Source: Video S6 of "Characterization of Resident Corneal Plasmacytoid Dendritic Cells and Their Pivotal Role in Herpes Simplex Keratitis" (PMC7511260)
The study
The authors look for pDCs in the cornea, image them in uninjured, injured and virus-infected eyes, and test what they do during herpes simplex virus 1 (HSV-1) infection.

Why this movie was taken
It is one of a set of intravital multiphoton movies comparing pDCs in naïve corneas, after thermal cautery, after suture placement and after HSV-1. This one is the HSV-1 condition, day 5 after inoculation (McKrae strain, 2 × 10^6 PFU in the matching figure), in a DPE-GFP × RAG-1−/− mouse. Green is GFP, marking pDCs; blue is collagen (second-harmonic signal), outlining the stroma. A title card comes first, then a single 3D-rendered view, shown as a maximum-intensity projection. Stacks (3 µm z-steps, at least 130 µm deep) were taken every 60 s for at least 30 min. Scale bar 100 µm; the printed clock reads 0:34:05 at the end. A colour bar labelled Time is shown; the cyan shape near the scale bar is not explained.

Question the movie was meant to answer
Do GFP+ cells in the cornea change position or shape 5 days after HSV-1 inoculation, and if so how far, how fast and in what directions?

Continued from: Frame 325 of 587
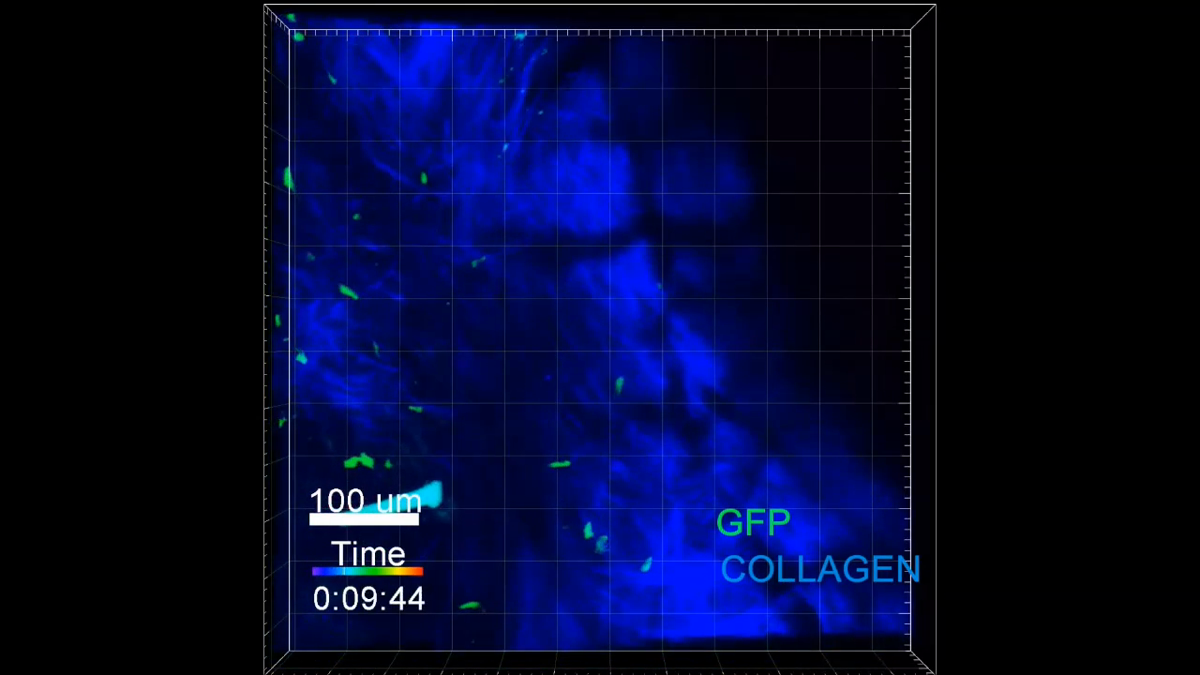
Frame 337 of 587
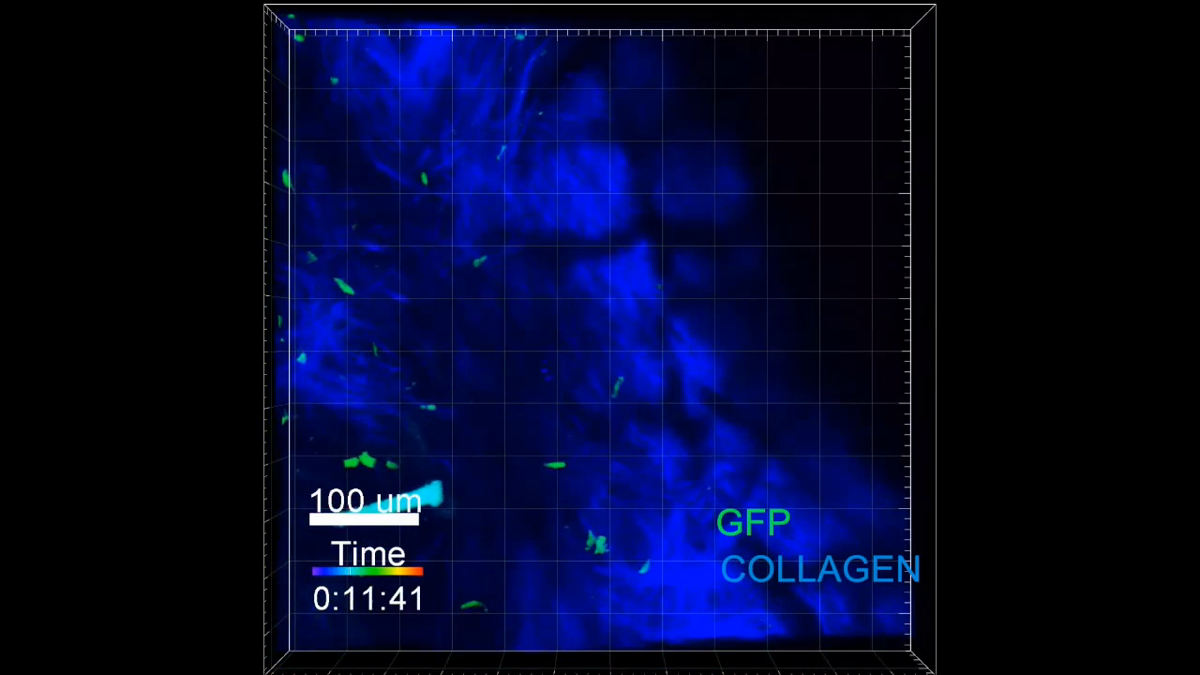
Several pDCs now remodel or crawl against tissue that barely moves. The most obvious change is in the mixed-signal pair: one body reaches its stationary partner over the first minute, completing an approach of about 20 µm made in steady steps since 5:51 (about 4 µm/min), and by the second minute they form one irregular outline about 20 µm wide. They may be touching, but overlap at different depths would look the same in this projection, so contact is not shown.

The rod over collagen reverses its shortening, holding compact for the first minute and then stretching into a thin, uneven cell about 20 µm long around nearly the same centre. This again fits probing. The pinched rod slips about 4 µm farther on its reversed heading.

Among the scattered pDCs, the small cell that had crept away by 7:48 reappears about 12 µm back, close to where it started, while the large object stays within 1-2 µm. If it is the same cell, it has crawled out and returned. The arched profile resolves into two lobes, possibly neighbouring bodies that overlapped, so reading it as one large cell now looks doubtful; division is not shown. No common heading emerges.

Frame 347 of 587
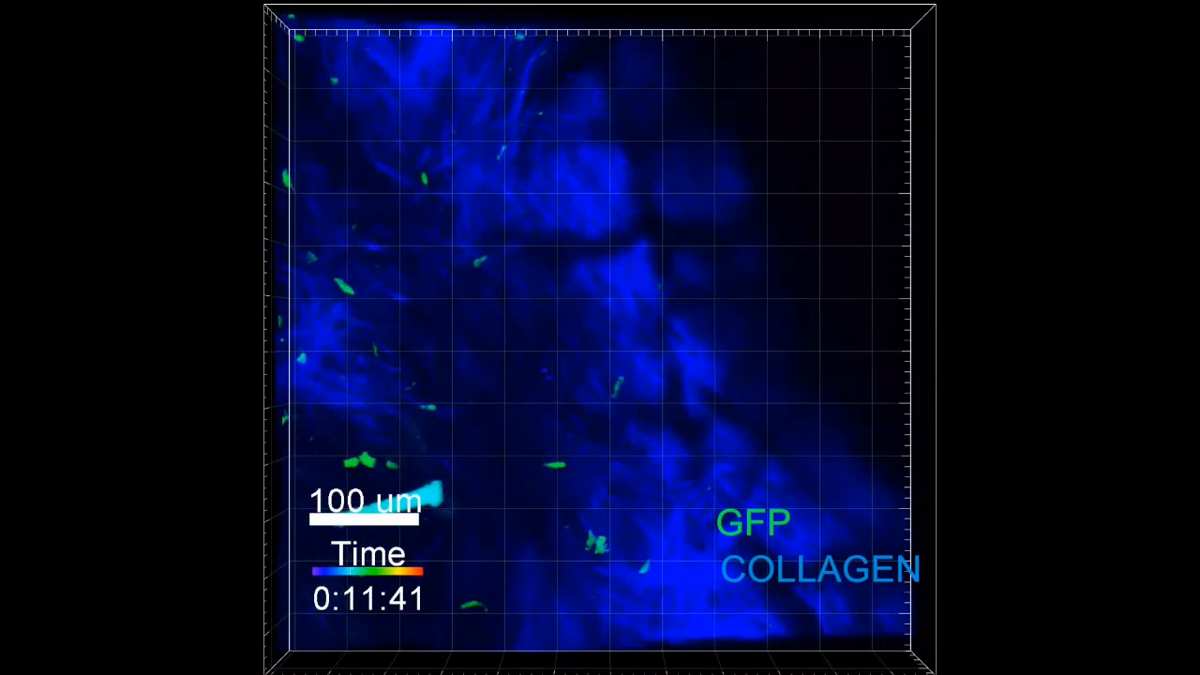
No biological time has passed: the printed clock still reads 0:11:41, and every pDC, the collagen texture and the large unidentified object keep the same outline and place, so this is the same stack held on display. The stillness is not a pause in crawling or probing. It leaves open whether the thin rod over collagen will shorten again, whether the displaced cell among the scattered pDCs will keep its heading, and whether the mixed-signal pair will separate, which would weaken the case for lasting contact.

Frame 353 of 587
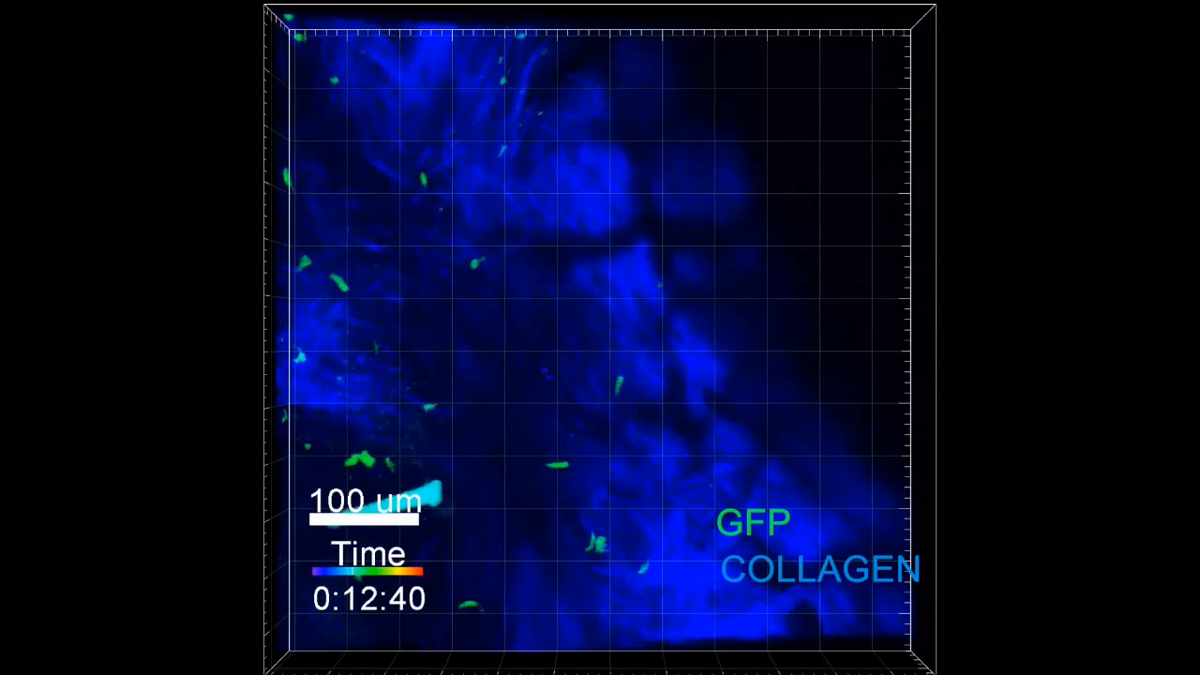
Over this minute the pDCs mainly shorten and reshape, with little net travel. The rod over collagen contracts again, from about 20 to 16 µm, and becomes a smooth wedge around nearly the same centre. Its repeated lengthening and shortening without advance strengthens the case for in-place probing. The mixed-signal pair stays joined in outline, so the apparent contact persists, though overlap in depth remains possible.

An arched pDC near the lower edge keeps one end almost fixed while the other withdraws, leaving a faint speck behind. A retracting tail, probably still linked by a thread too thin to detect, would explain this. Among the scattered pDCs, one elongated cell slides about 5 µm along its axis while the large object barely moves, consistent with slow crawling.

Other cells brighten, vanish or appear, including small mixed-signal spots in the fibrous collagen. Because collagen texture also changes sharply in places, local depth shift probably contributes, and recruitment is not shown.

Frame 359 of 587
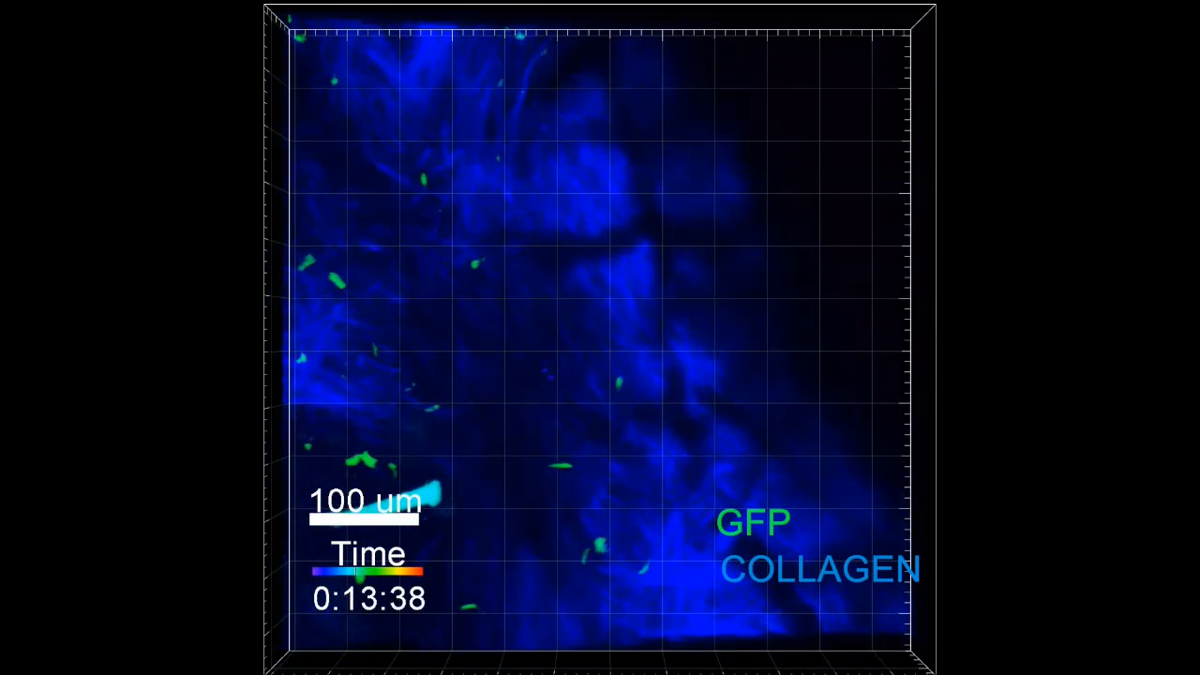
The mixed-signal pair comes apart this minute, so any contact was brief, or the two bodies only overlapped in depth. The compact body stays within a few microns, while its partner emerges as a thin, curved cell separated by a narrow gap. My earlier reading of persistent contact is therefore weakened.

The rod over collagen keeps shortening, from about 16 to 10 µm: one end holds while the other draws in, again fitting in-place contraction and probing. The pinched rod thins into a tapered spindle and shifts only 2-3 µm. Near the lower edge, the speck left behind by the arched pDC is no longer visible, as expected if a retracting tail was pulled in, though a depth shift could also hide it.

Cells at the side margin disappear as the collagen boundary there moves inward, so the field probably shifted past them. The mixed-signal spots in the fibrous collagen also fade as nearby texture changes, which again argues against recruitment. No common heading appears.

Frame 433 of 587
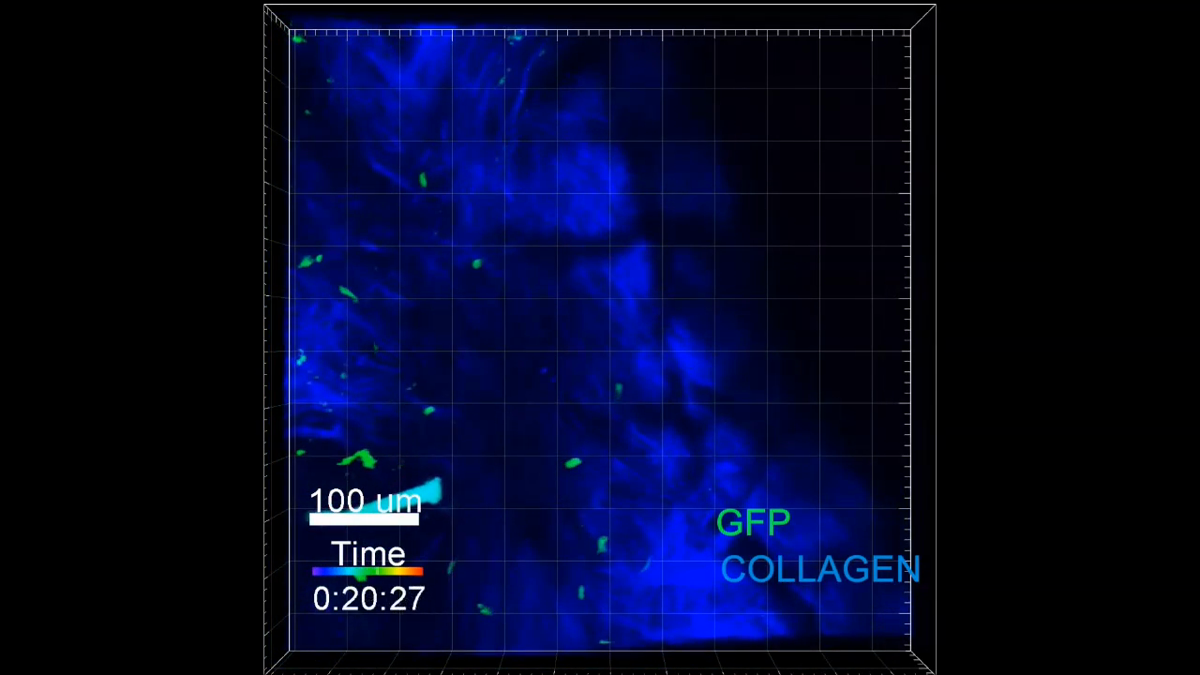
Given nearly seven minutes, a few pDCs show sustained crawling, two of them turning back along their own paths, while others remain anchored. The thin cell from the separated pair travels about 33 µm away from its compact partner, at roughly 9 µm/min for two minutes, then slowing and nearly stopping. The partner, the large object and the collagen stay almost fixed, so drift cannot explain this, and this mixed-signal body is very likely a living cell.

The spindle-shaped scattered pDC creeps a few microns farther, ending an outward run of about 42 µm since 5:51, halts near 16:30, then comes back about 19 µm along the same line. The pinched rod advances about 12 µm in two minutes, slips back nearly as far, then advances again and ends short and thick. Front and rear therefore swap repeatedly, which argues against a steady gradient and suggests confinement to a track, perhaps between lamellae.

A small GFP+ body creeps about 17 µm in four minutes up to an elongated pDC near the side margin. Near the lower edge two bodies trade brightness, so their apparent shift is insecure. The rod over collagen re-extends, then shortens and dims, moving only about 6 µm. Small mixed-signal spots appear where collagen texture changes, so recruitment remains unproven.

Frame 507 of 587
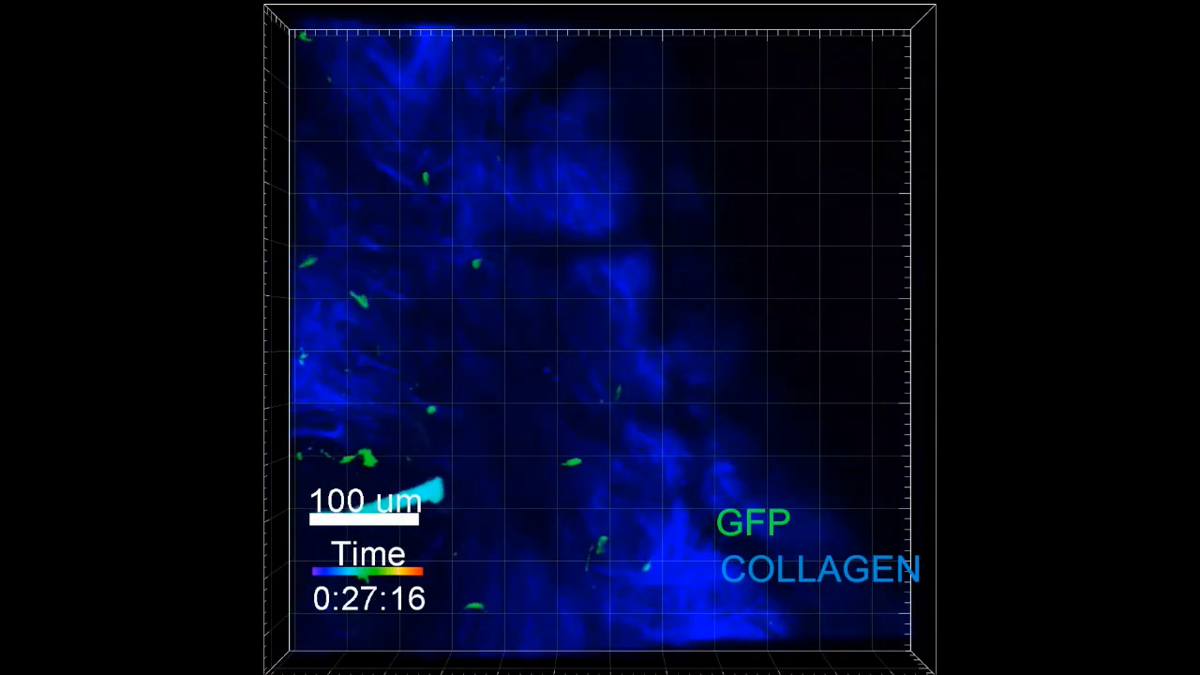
Crawling is again confined to a few pDCs while most stay anchored, and the main event is a return. The thin pDC that had left its compact partner turns round after 20:27 and crawls back about 30 µm in just under seven minutes (4-5 µm/min on average), close to its outward path. It stretches and thins late on, leaving a faint speck behind, probably a retracting tail. The partner stays nearly fixed and the large object moves only 2-3 µm, so drift cannot explain this. The cells end close together in the projection; contact and attraction are not shown.

The spindle-shaped scattered pDC continues its own return for about 14 µm, mostly in the first two minutes (up to about 10 µm/min), then stalls. Counted from its turning point near 16:30 it has come back about 35 µm, to within about 10 µm of where it stood at 5:51. The pinched rod stays near its last position. Near the lower edge, two neighbouring bodies brighten and dim alternately, so the apparent 9 µm shift there may not be crawling.

A beaded GFP trail appears beside the arched pair, perhaps a thin process or cell fragments. Several faint pDCs vanish as nearby collagen fades, so depth change or signal loss may explain their disappearance rather than death.

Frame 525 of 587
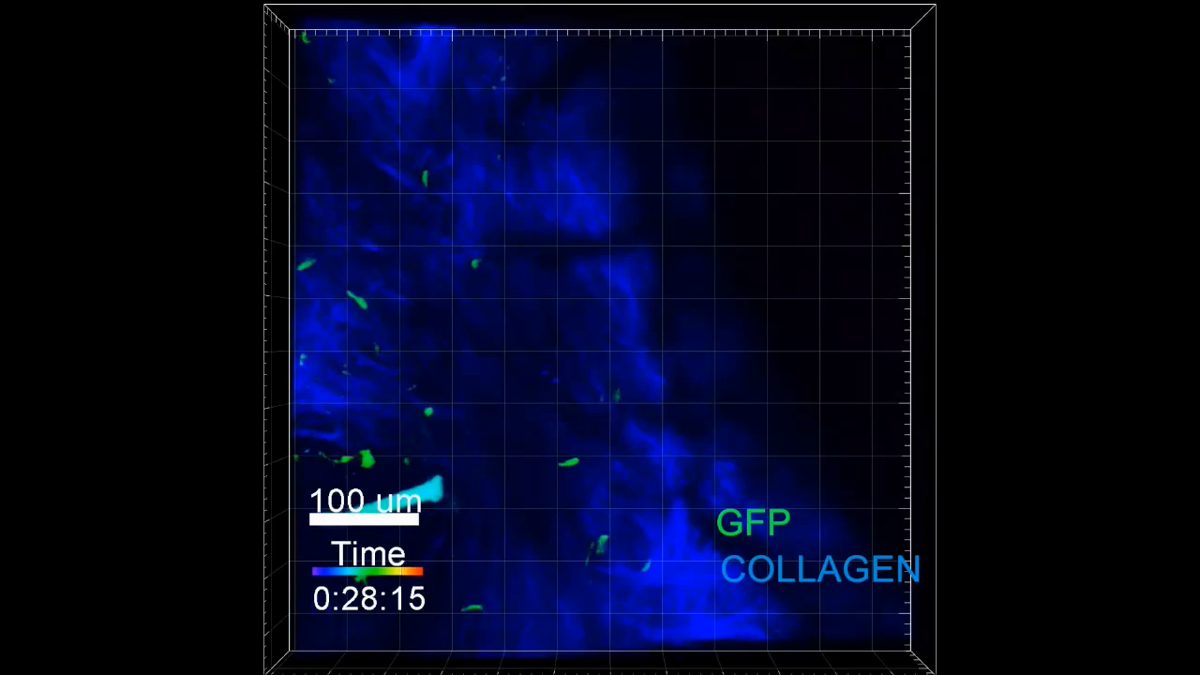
Most pDCs stay anchored this minute and mainly change shape. Several widely separated ones, including the pinched rod and the one near the lower edge, shift about 2-4 µm in much the same direction. The collagen stays within about half a micron, so simple sideways drift of the tissue explains little of this. The shifts come with changes of outline, and are probably each cell's own extension or retraction rather than a shared heading.

The reshaping differs between cells. The lower-edge pDC flattens into a thinner, longer profile, and the pinched rod draws one end into a fine tip as its body slips back a few microns, probably protrusion or probing. The spindle-shaped pDC, stalled for several minutes, thins into a slender rod, lengthening from about 21 to 26 µm. The larger body of the arched pair becomes more compact as its link to the smaller body thins, while the beaded trail persists, so the trail was not a momentary artefact, though process and fragments both remain possible.

Elsewhere the long-anchored rod over collagen shortens and dims while faint spots brighten among the collagen fibres. Depth shift could explain both, so neither death nor recruitment is shown.

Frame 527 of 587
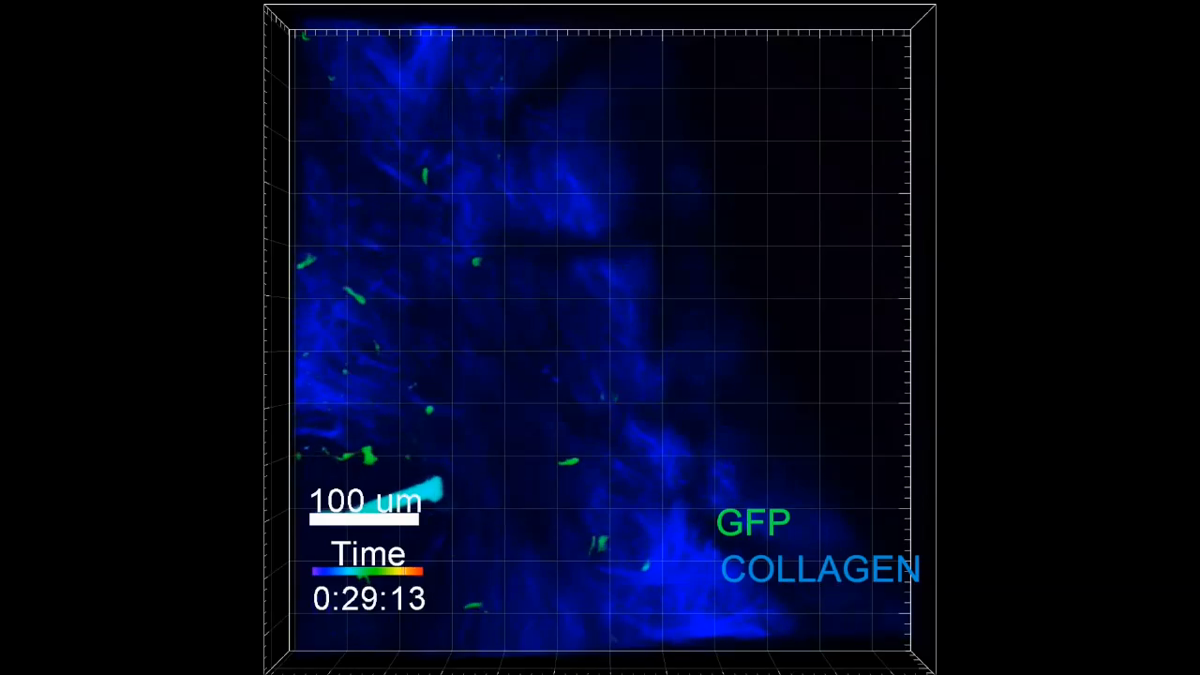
Most pDCs stay anchored while their processes keep reshaping. Several separated cells shift about 2-4 µm the same way, so slight tissue movement probably contributes, although the large object barely moves. The spindle-shaped pDC, now a slender rod, moves a little farther, about 5 µm, back along the line it used before; after allowing for the shared shift, its crawling is at most a few microns.

The arched pair's link, which had thinned, is thicker again and runs in a curved line from the larger body to the smaller one. That favours a flexible process that refills with cytoplasm over separating fragments, although overlapping cells remain possible. In the clustered pair, the returning thin pDC now lies alongside its compact partner as two narrow, roughly parallel bodies with a gap between them. Its trailing end has come in by more than 10 µm, so rear retraction has probably completed its return. The gap shows that any touching is not continuous.

The rod over collagen fades further, to a speck, as nearby collagen dims, again fitting loss of focus or depth better than proven death.

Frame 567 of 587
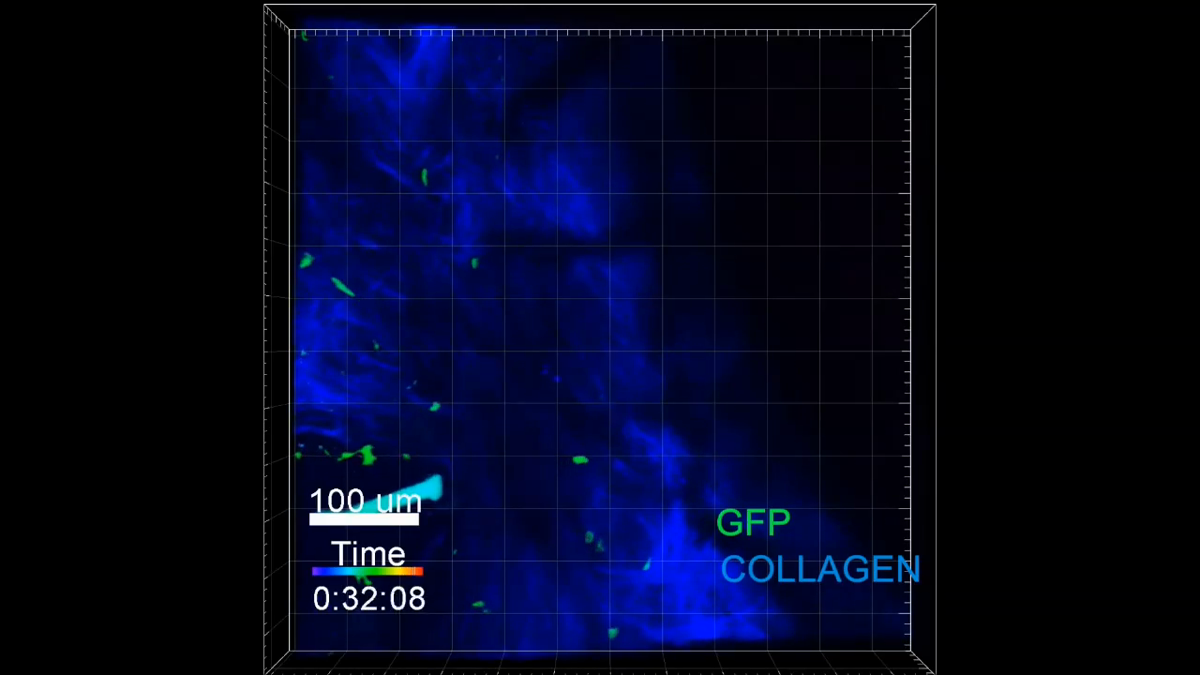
Two pDCs resume crawling in different directions, each along the line it has used before, while most stay anchored. The pinched rod pulls in its narrow end by about 13 µm over three minutes while its front gains about 8 µm, slowing as it becomes short and thick. Rear contraction probably drives this, so the fine tip I read as a protrusion or probe was more likely a trailing tail. The slender spindle cell creeps 3-4 µm at first, then slides about 12 µm along its axis in two minutes (about 6 µm/min), heading nearly the opposite way and outward for a second time. The large object shifts only 1-2 µm, so drift explains neither movement, and the opposed headings argue against a common cue.

The two narrow bodies of the clustered pair become compact and more offset, so the returning pDC and its partner are two cells still lying side by side. The arched pair's beaded trail persists. A mixed-signal body appears near the lower edge by the second minute and remains, but its sudden arrival could mean movement in depth, so recruitment is not shown.

